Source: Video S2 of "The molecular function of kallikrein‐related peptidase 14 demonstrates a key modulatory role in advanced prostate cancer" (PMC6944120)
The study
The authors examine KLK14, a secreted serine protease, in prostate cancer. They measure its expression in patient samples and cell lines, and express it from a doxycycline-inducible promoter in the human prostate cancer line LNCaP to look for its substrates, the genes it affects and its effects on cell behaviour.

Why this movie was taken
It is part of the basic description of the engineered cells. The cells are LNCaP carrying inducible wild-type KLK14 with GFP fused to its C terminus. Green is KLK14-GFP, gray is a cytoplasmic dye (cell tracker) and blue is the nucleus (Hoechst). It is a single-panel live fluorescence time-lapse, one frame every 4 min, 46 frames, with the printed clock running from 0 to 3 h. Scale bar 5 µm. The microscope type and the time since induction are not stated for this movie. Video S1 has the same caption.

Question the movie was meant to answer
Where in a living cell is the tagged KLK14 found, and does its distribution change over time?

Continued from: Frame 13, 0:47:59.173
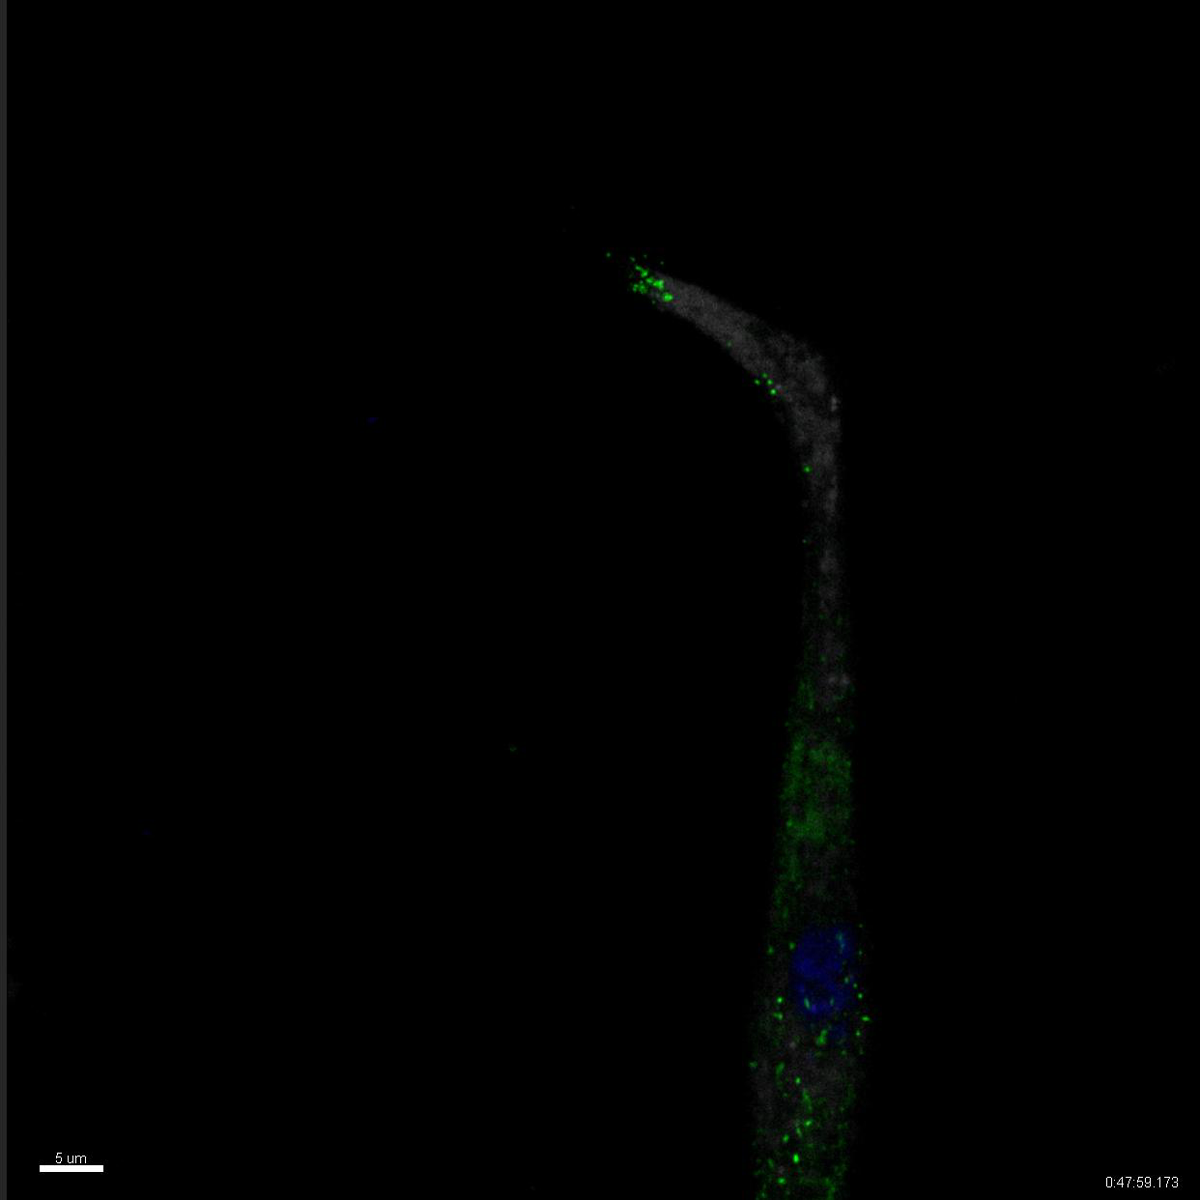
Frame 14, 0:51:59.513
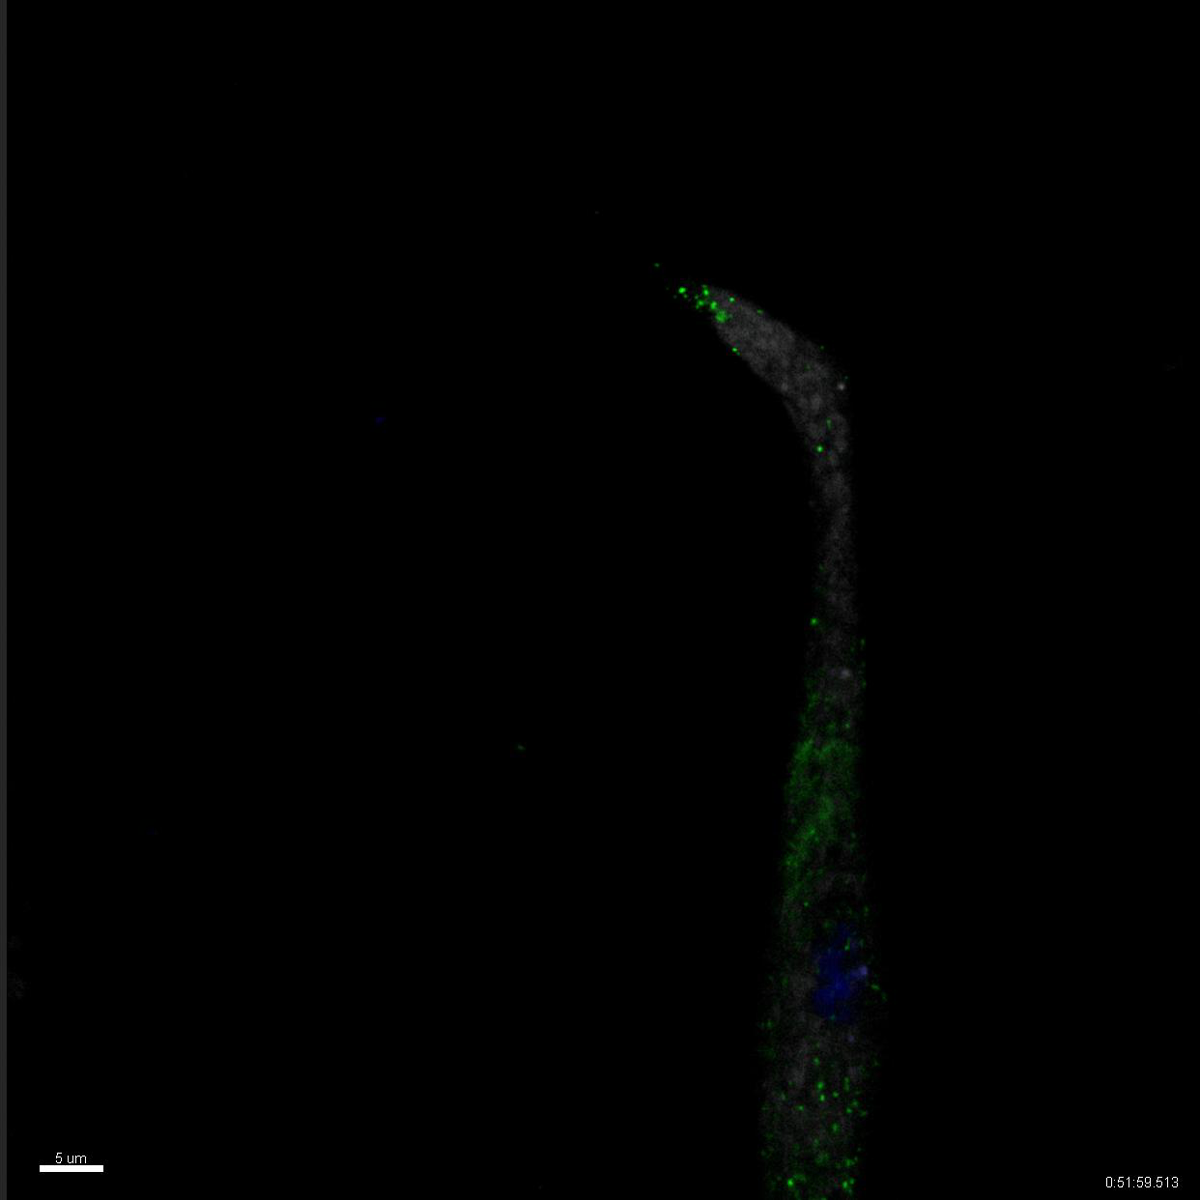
The cell keeps withdrawing its process at the same fast pace or slightly faster: the tip comes in by roughly another 4 µm after allowing for field shift. The outer arm becomes shorter and thicker, as expected if its cytoplasm is being drawn in as the tip retracts.

KLK14-GFP carriers again stay with the tip, now as a looser cluster partly overlapping the dye-filled end. A lone punctum still lies a few micrometres beyond. If it is the one seen at 48 min, it has followed the tip, favouring a retraction fibre over free release.

The four puncta inside the bend are gone, so the gathering I suggested there was at most brief. Single puncta now lie nearer the tip, within the bend and along the shaft, but their origins cannot be traced.

The main pool stays put and looks strand-like again. Puncta thin out around the narrower nuclear section while remaining common farther behind it, probably through carrier movement or a focal change.

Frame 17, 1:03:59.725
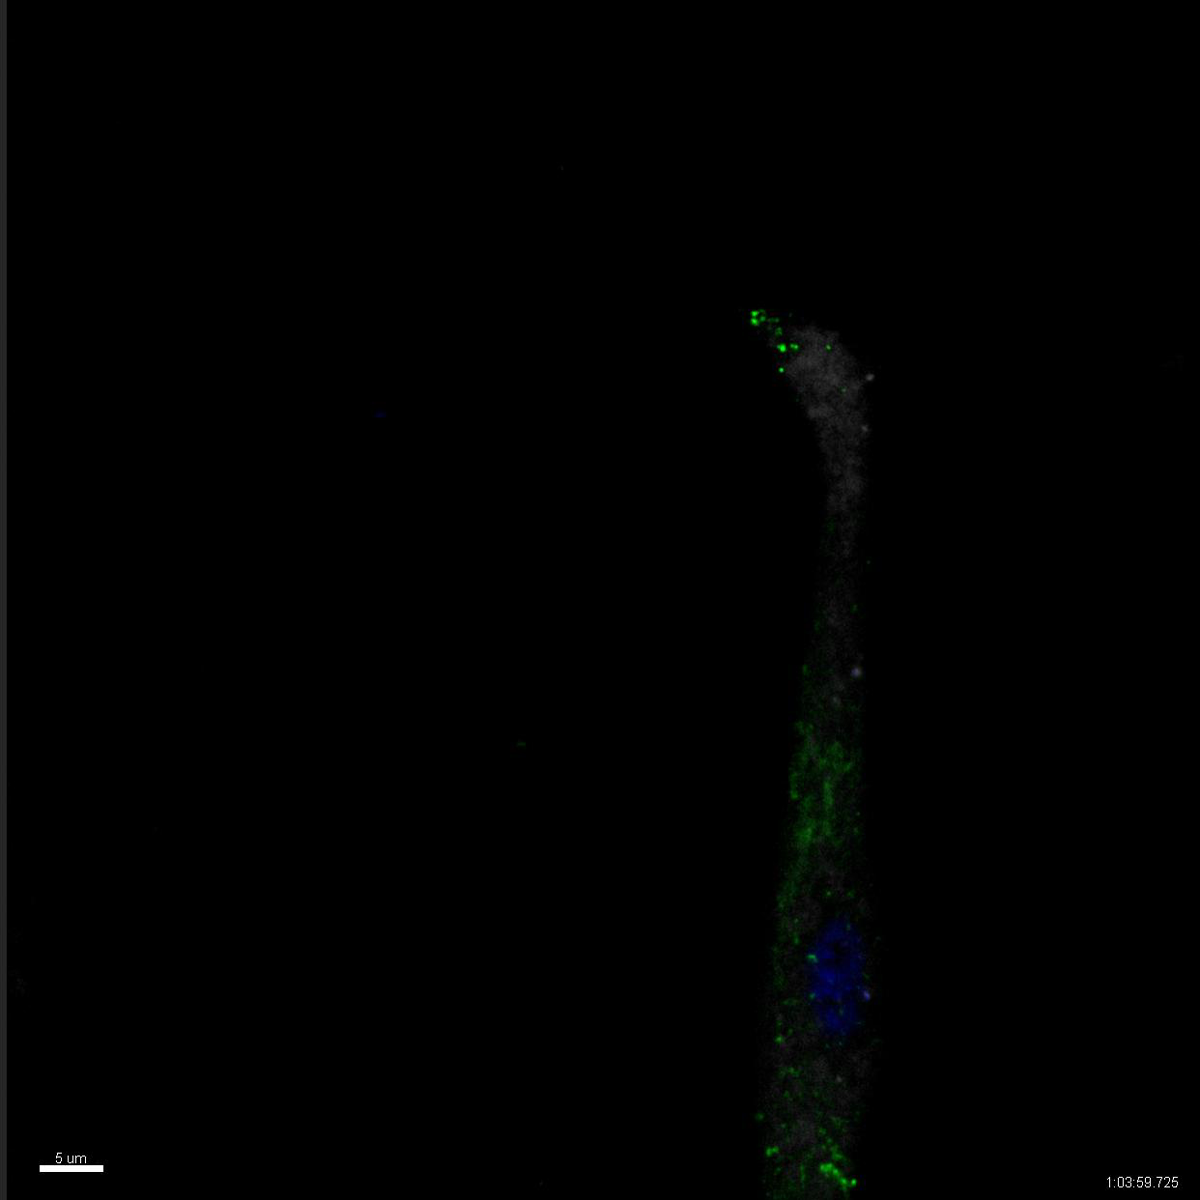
The cell keeps retracting its process, but the pull slows after a fast start: the tip cluster comes in by about 4 µm by 56 min, under 1 µm over the next 4 min and then roughly 1–2 µm. The outer arm shortens to a blunt hook packed with cytoplasm, consistent with contraction working against a remaining adhesion.

KLK14-GFP carriers stay with the tip throughout. At 64 min the dye-filled end has pulled in faster than the outermost puncta, leaving a small group about 3 µm beyond it, joined by a loose trail. This fits carriers held in thin retracting membrane, although attached extracellular material remains possible. The lone outlying punctum is gone by 56 min, so its fate is unknown.

The strand-like main pool stays put. The nuclear section broadens with few puncta over it, mostly at its margin, again supporting exclusion. Behind the nucleus, carriers remain scattered until 60 min, then appear clumped farther back, perhaps through transport or a focal change.

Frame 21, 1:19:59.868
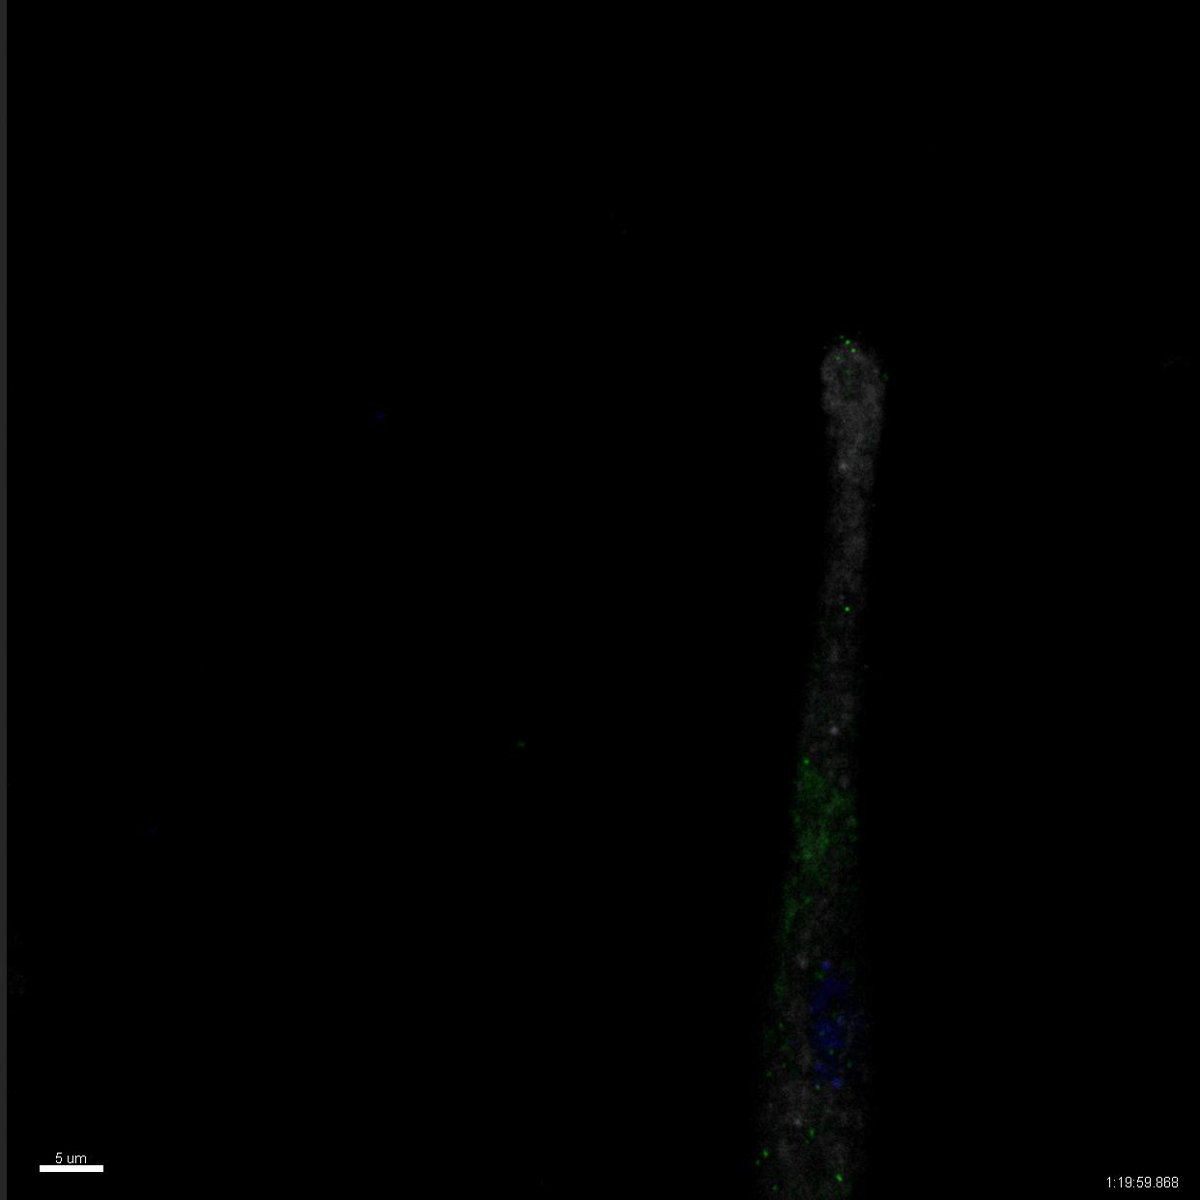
The cell now lets go of its sideways hold. Its hooked arm straightens by 72 min into a blunt end in line with the shaft, then rounds into a knob, which suggests that the adhesion holding the bend failed. The straightened tip then stays where it is, while the nucleus shifts nearly 4 µm and the front of the main KLK14-GFP pool about 2 µm away from it. Background specks barely move, so the cell body is probably translocating, with the pool keeping its place between nucleus and process.

At 68 min a faint line of puncta still trails from the tip's outer corner along its former path, as a retraction fibre would. One or two faint GFP-positive specks also appear where the tip had been around 40 min, some 15–20 µm from the new end, so a little material was probably left on the substrate or on a long fibre. Other migrating cells leave retraction fibres that carry vesicles (PMC9786993), but nothing here identifies these specks.

The bright tip cluster fails to reform. A few puncta rim the end, and others lie just inside it from 76 min, so capture into the cell is possible alongside release or shedding. Between 64 and 68 min puncta behind the nucleus also fall by about half and keep thinning, and the pool dims by about a quarter without loss of dye, so focus or bleaching may contribute. Few puncta overlie the nuclear section, again giving no sign of nuclear build-up.

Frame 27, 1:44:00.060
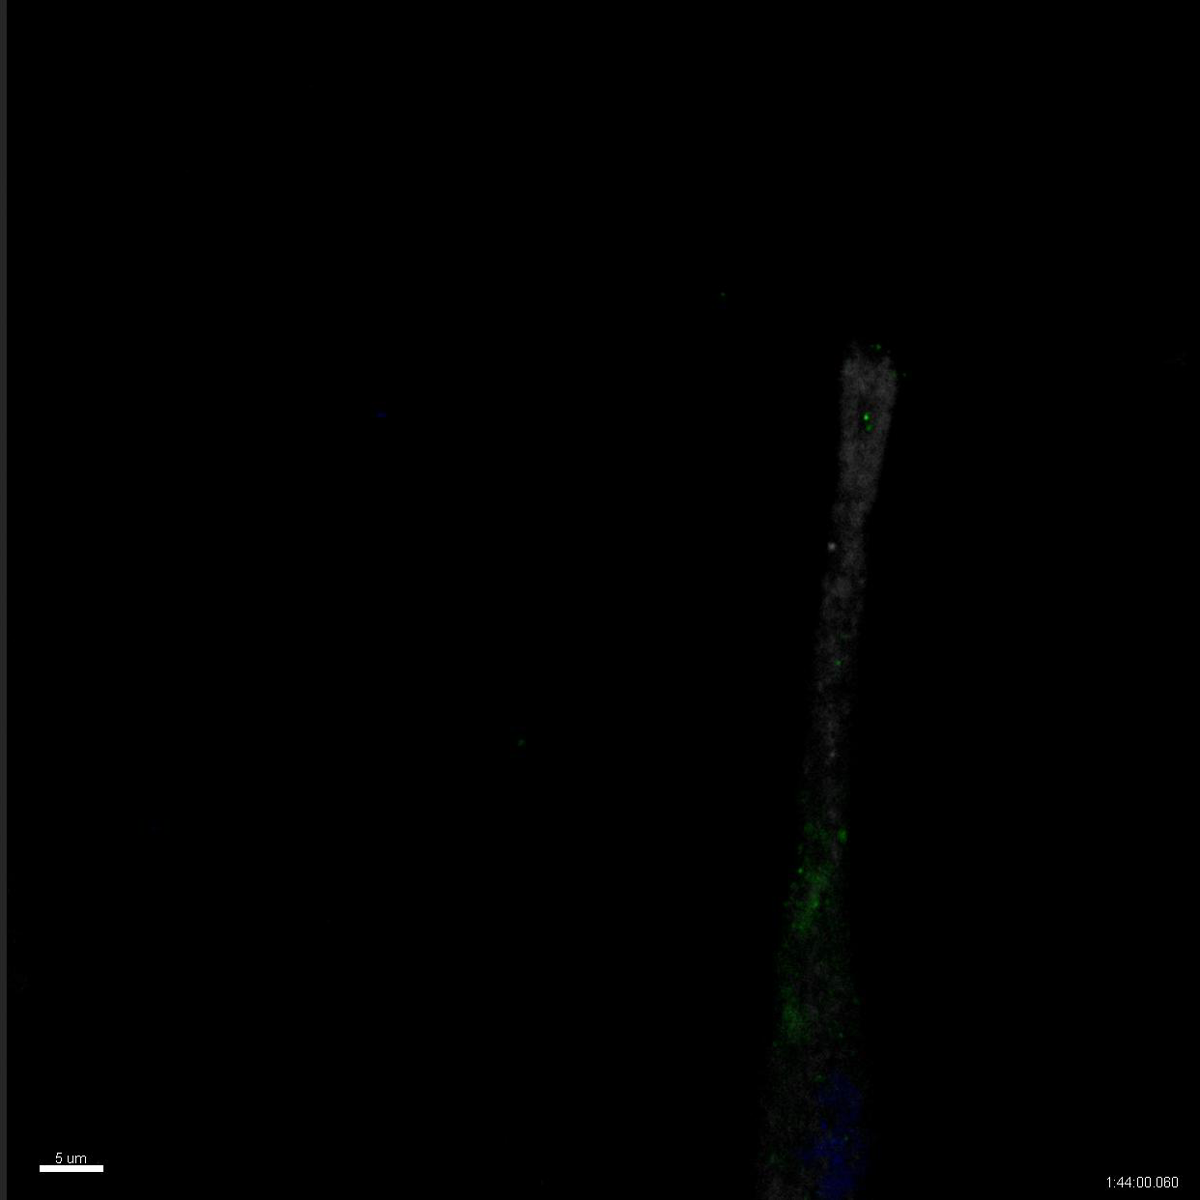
The cell body keeps moving away while the process tip holds its ground, so the process stretches. The nucleus travels about 8 µm or more, partly leaving the field, and the main KLK14-GFP pool follows by roughly 5 µm and lengthens toward it, while the tip and background specks barely shift. The shaft thins just behind the tip and the rounded knob becomes a flat-ended wedge, as expected if the tip has re-adhered and is under tension, though adhesions are unlabelled.

The few KLK14-GFP puncta already just inside the tip give way to a compact group that brightens from 1:28 to 1:36. It lies about 6 µm behind the edge in a dye-poor spot, where the puncta of 1:20 were about 3 µm behind it. This favours material gathered inward from the tip, perhaps in an endosome, lysosome or stalled secretory compartment, although delivery from the body is not excluded. Puncta at the edge come and go without rebuilding the large cluster, and few overlie the nuclear section.

A faint GFP-positive speck is still seen in most frames until 1:40 where the tip had been an hour earlier, shifting by a few micrometres, as loosely tethered or shed material might.

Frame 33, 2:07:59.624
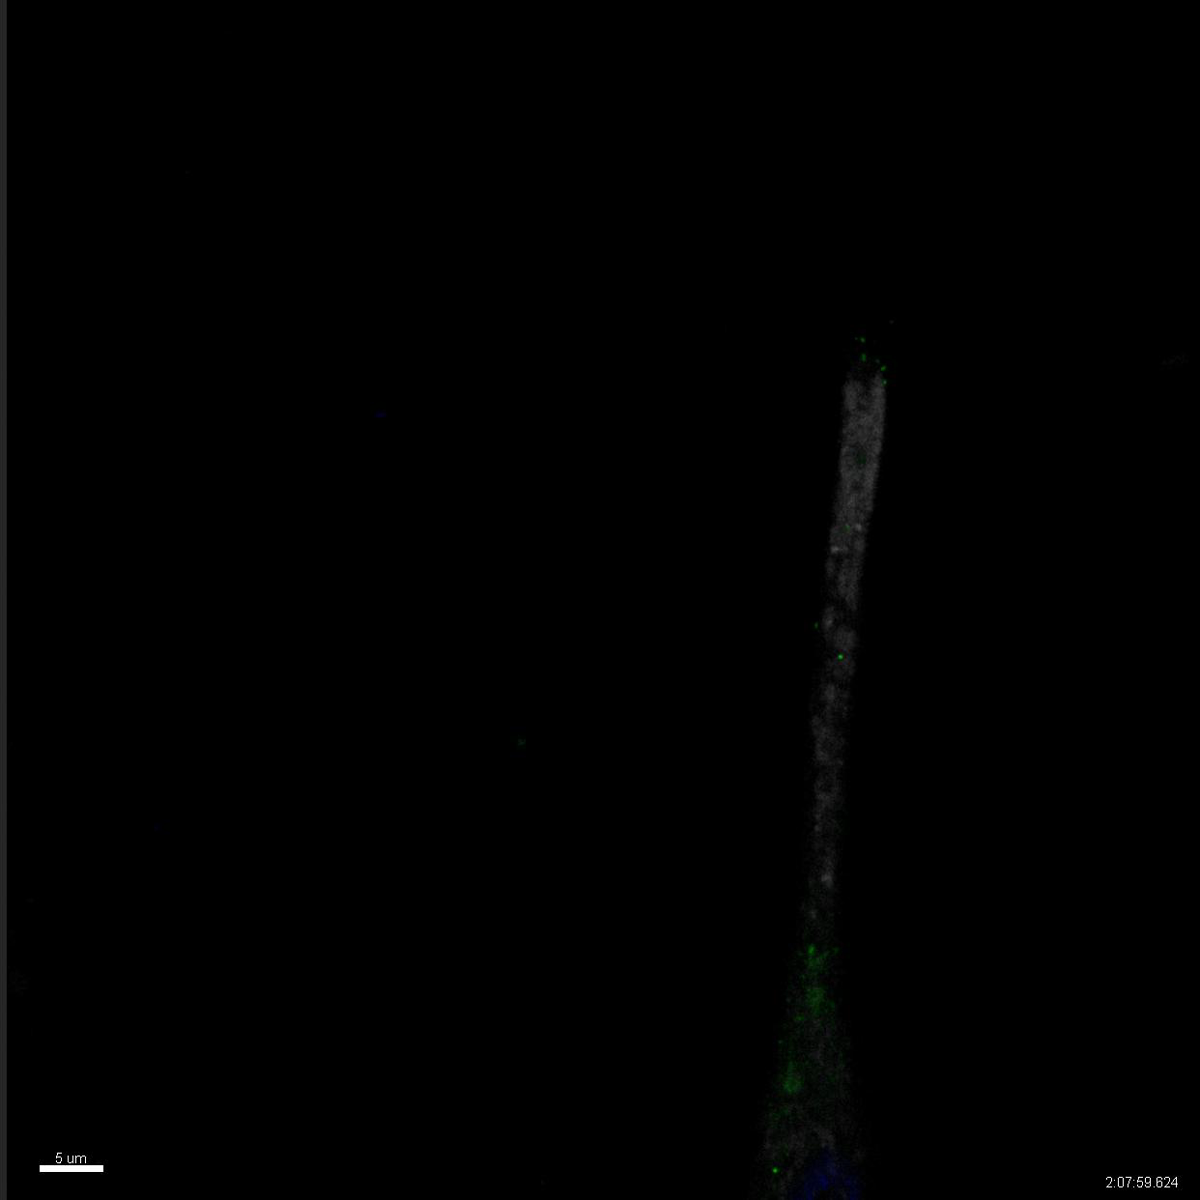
The cell body keeps moving away from its process tip, so the process goes on stretching. The nucleus travels about 6 µm more and has nearly left the field, while background specks hold still. The leading part of the main KLK14-GFP pool recedes by about 9 µm and its rear by less, reversing the earlier lengthening. The pool gathers in the cone at the base of the shaft, as Golgi and ER pulled along with the nucleus would, and it goes on dimming although the dye there does not.

At the tip, the wedge narrows and its dye-filled edge slips back about 2 µm, while KLK14-GFP puncta remain near the former edge. Thin, still-attached membrane could hold them, though deposited material would look the same.

The KLK14-GFP group inside the tip dims after 1:44, most sharply at 2:04, but is still faintly present at 2:08. It slips back with the tip and keeps 6–7 µm behind the edge in a dye-poor spot, so it is a compartment lasting at least 40 min rather than a passing carrier; an endosome, lysosome or vacuole would fit. Single puncta, some bright, come and go along the shaft, compatible with microtubule transport, but neither their direction nor any link to that group can be traced at 4-min sampling.

